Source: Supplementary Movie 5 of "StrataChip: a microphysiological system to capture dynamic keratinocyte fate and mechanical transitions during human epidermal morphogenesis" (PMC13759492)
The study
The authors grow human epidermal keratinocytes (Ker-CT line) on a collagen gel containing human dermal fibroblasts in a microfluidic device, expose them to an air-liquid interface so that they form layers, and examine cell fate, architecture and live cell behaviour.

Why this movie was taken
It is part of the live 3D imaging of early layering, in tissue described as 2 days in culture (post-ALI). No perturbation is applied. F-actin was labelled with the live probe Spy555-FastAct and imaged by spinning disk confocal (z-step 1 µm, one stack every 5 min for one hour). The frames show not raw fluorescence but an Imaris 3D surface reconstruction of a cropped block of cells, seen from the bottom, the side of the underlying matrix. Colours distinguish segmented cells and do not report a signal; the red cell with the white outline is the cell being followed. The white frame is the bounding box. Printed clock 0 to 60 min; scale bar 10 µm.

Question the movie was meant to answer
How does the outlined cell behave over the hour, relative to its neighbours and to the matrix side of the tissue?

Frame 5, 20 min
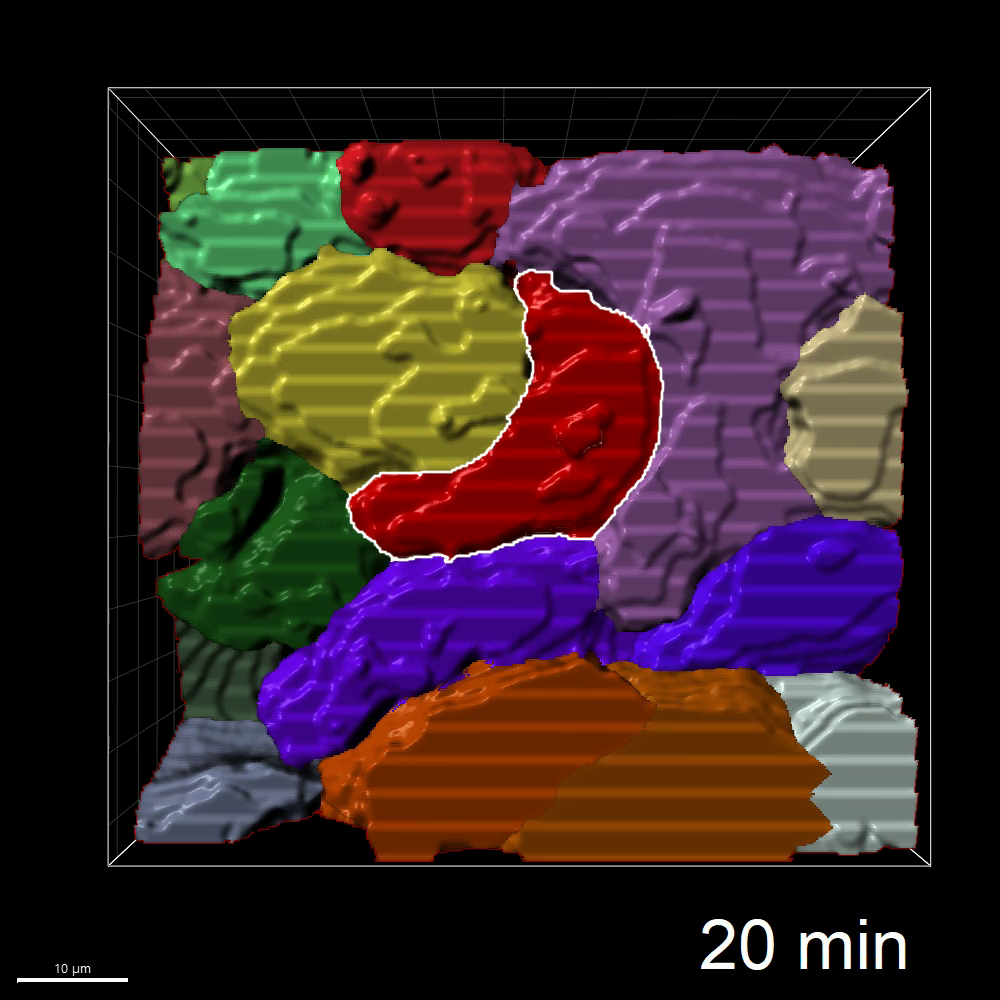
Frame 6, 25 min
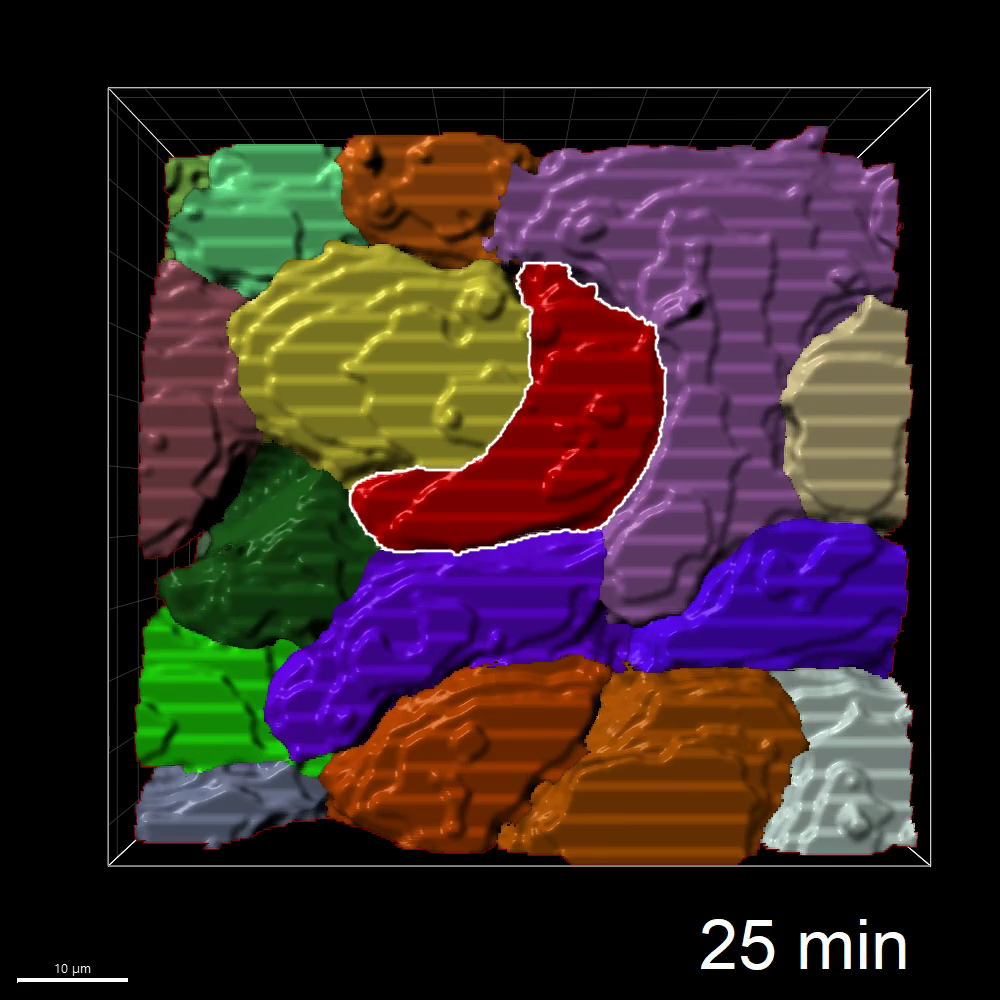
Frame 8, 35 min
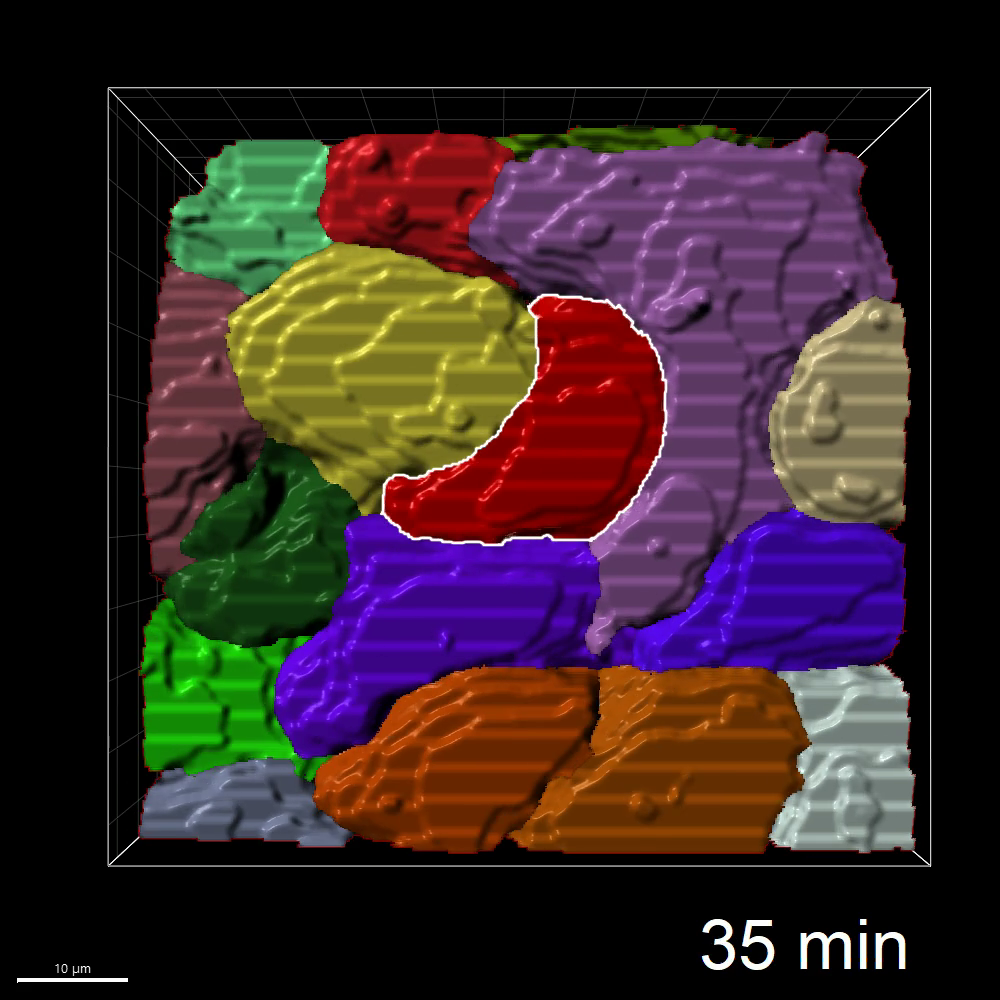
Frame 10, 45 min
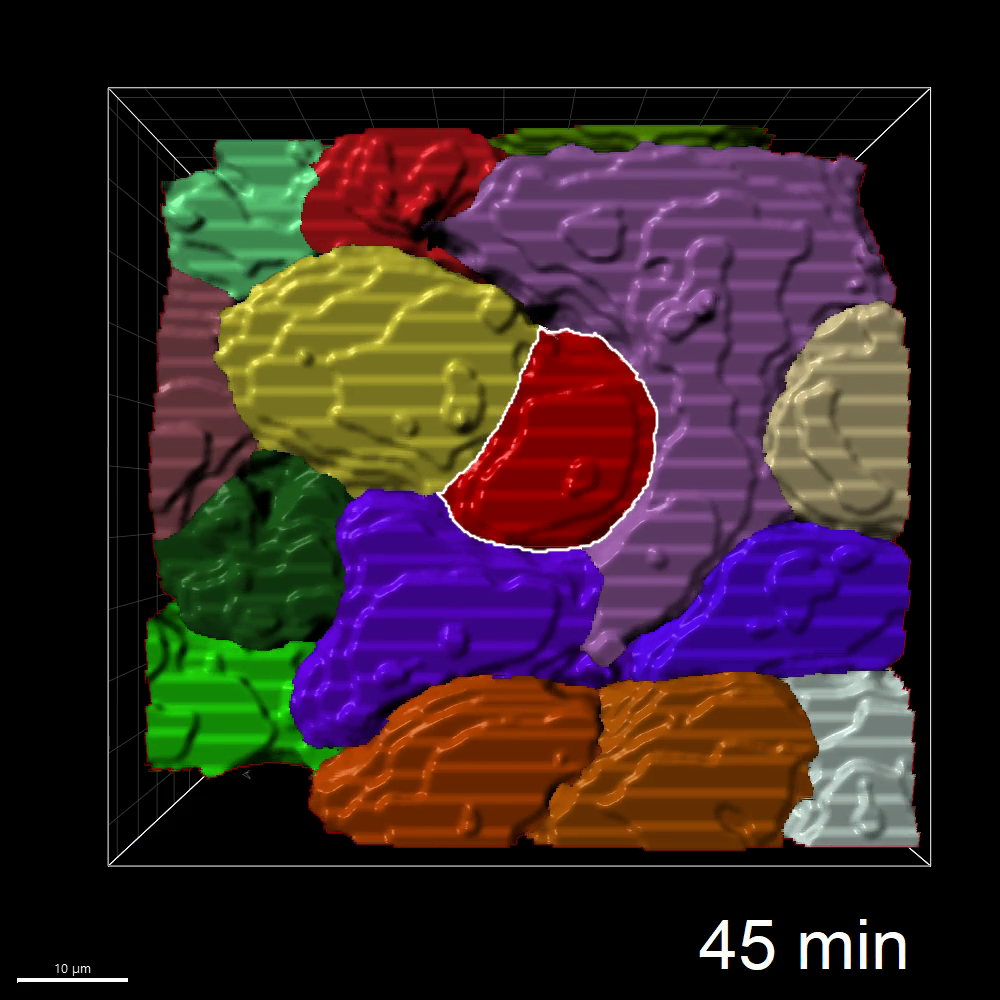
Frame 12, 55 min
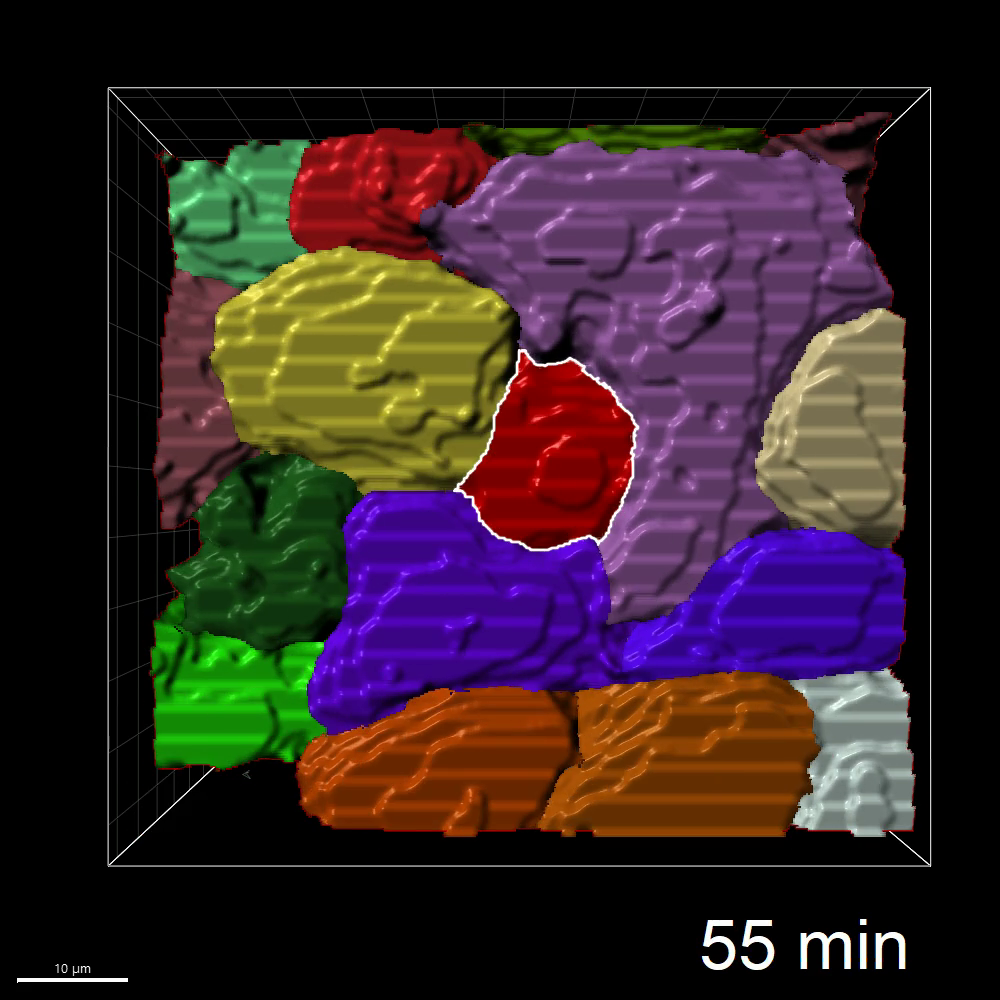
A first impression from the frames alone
The lower neighbour appears to move bodily toward the vacated space, advancing at one end while its rear withdraws. Seen: from about 25 to 60 min this cell's far end moves roughly 4-5 µm toward the followed cell (visual estimate), while its front grows a blunt lobe that meets the cell in the former bend by 35 min and pushes into the followed cell's lower side by 60 min. Over the same period the cell on its other side extends about 3 µm the opposite way. A uniform stage shift or perspective change would not move adjacent cells in opposite directions. Inference: the neighbour may be migrating or being pulled into the space rather than passively stretching, so delamination may be coupled to a directed move of one neighbour. The notes treat it only as taking up vacated ground. Steady tracking over several frames makes segmentation jitter less likely, but the lowest slices may not mark the true rear.

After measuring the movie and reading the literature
Neighbour reshapes as skin cell leaves base
In one event, as a skin cell lifts off the matrix, the cell below it in the view draws in its far corner by about 2-4 micrometres and widens into part of the freed ground, so it reshapes and enlarges rather than moving as a whole, while another neighbour takes more of the ground.

When a basal skin cell leaves the matrix, its neighbours must cover the ground. The first reader proposed that one neighbour moves bodily into it. This is one event. It has no repeat, no usable baseline and no motility or force marker, so cause is untested.

What is seen: from 25 to 60 min the lower neighbour's far edge moves in by 4.4 µm raw, a lobe forms at 30-40 min, and the adjacent orange cell extends the other way. The tissue also rises 4.7 µm through the stack in that time, so cells seen from below shrink and tilt. Correction leaves 2.5-3.7 µm at that edge and a centroid shift of 1.7-2.5 µm toward the space. The stated refutation, fixed rear and fixed centroid, is not met.

One result favours the reader. Along each cell's line to the space, this neighbour's rear moves in more than that of any other of 8 cells, +1.9 to +4.6 µm, and it is the only 1 of 8 positive under all four scale models. Its centroid shift and the mauve cell's are the two largest toward the space.

Other results go against bodily motion. Its net front on that line moves only 0.0-0.3 µm, having advanced 2.1 µm and fallen back. Its right end and lower border do not follow, and its area grows 20-47%. It is not the only leader: mauve takes 49-54% of the ground and this cell 31-34%.

The raw slice of the event adds a test without surface rendering. The departing base, 21 µm wide, closes by 35-40 min. Of two in-plane neighbours, the right one stretches, front 8.8 µm and rear 1.5 µm. The left one does not spread by the end: the nearest boundary finishes behind its starting front. From about 45-50 min a profile about 15 µm wide lies beneath the lifted cell, so a cell from outside the plane entered. It may be the lower neighbour's lobe, but the slice position is unmarked.

The best reading (about 60%) is reshaping: this neighbour draws in one corner, widens and enlarges, as one of two that fill the ground. Crawling or pulling of the whole cell keeps about 20%; squeezing by the orange and green cells cannot be excluded.

The source paper reports the delamination but, in the passages read, not the neighbours; Fig. 4 was not supplied, and no supplementary figure caption concerns this event. Basal closure by neighbours in about 30 min is known in MDCK extrusion (PMC7810754). What is left as new is small: unequal shares and one withdrawing corner, in one human event.

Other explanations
1. Whole-cell crawling or pulling of P into the space. For: P's rear moves in most of 8 cells; lobe first, rear mostly after 40 min; centroid 1.7-2.5 µm toward the space. Against: net front motion 0.0-0.3 µm on that line, right end and lower border do not follow, area grows, mauve takes more ground. About 20%.
2. Exchange with other neighbours: orange and bright green cells squeeze P's corner, independent of delamination. For: they cover 0-18% and 13-36% of the ground P loses, and orange extends past it. Against: most of the lost ground is covered by neither, and green's own motion is within about 2 µm of zero and changes sign with the model. No baseline, so it cannot be excluded and may be part of the best reading. About 10% as the sole cause.
3. Drift, tilt and perspective only. For: they explain roughly 15-40% of the raw left-edge motion. Against: 1.9-3.6 µm of rear motion remains under every model, when most other cells' rears move the other way. About 7% alone; certain as a contributor.
4. Segmentation error. For: labels break at 15 and 40 min. Against: smooth trend; result insensitive to the P/right-blue cut. About 3%.

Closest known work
PMC7810754 (opened) is nearest: apoptotic extrusion in MDCK. Neighbours extend basal lamellipodia and seal the base in about 30 min. Same: neighbours close the base beneath a leaving cell on a similar time scale. Differs: laser-killed cells in a simple monolayer, no tracking of a neighbour's rear in the passages read. Left as new: in one human keratinocyte delamination, unequal shares among neighbours and a far-corner withdrawal in one of them.
PMC8163813 (opened): live imaging of delaminating basal progenitors in mouse skin explants; the passages found do not follow neighbours.
PMC5849617 (opened): Dsg1/Tctex-1/Arp2/3 and reduced junction tension promote keratinocyte delamination; neighbour displacement not found in the passages read.
PMC13120672 (abstract only): hemidesmosome loss and delamination.
PMC6214709 (Mesa 2018): not in the open collection, a lead only.

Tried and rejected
The watershed border between P and the right-hand blue cell was inconsistent (595-661 px); its centroids were replaced by a fixed cut, later varied at 600, 612 and 625 px. White and mauve block edges were unreliable as scale markers. Late phase-correlation lateral shifts (up to 20 px) were rejected because vertical junctions in the slice move about 10 px or less. 0-15 min was rejected as a baseline because of stack-floor clipping. The automatic basal fit at 0 min was wrong and set by hand. My first claims that P's displacement is 'not special' and that both in-plane neighbours spread were withdrawn after checks.

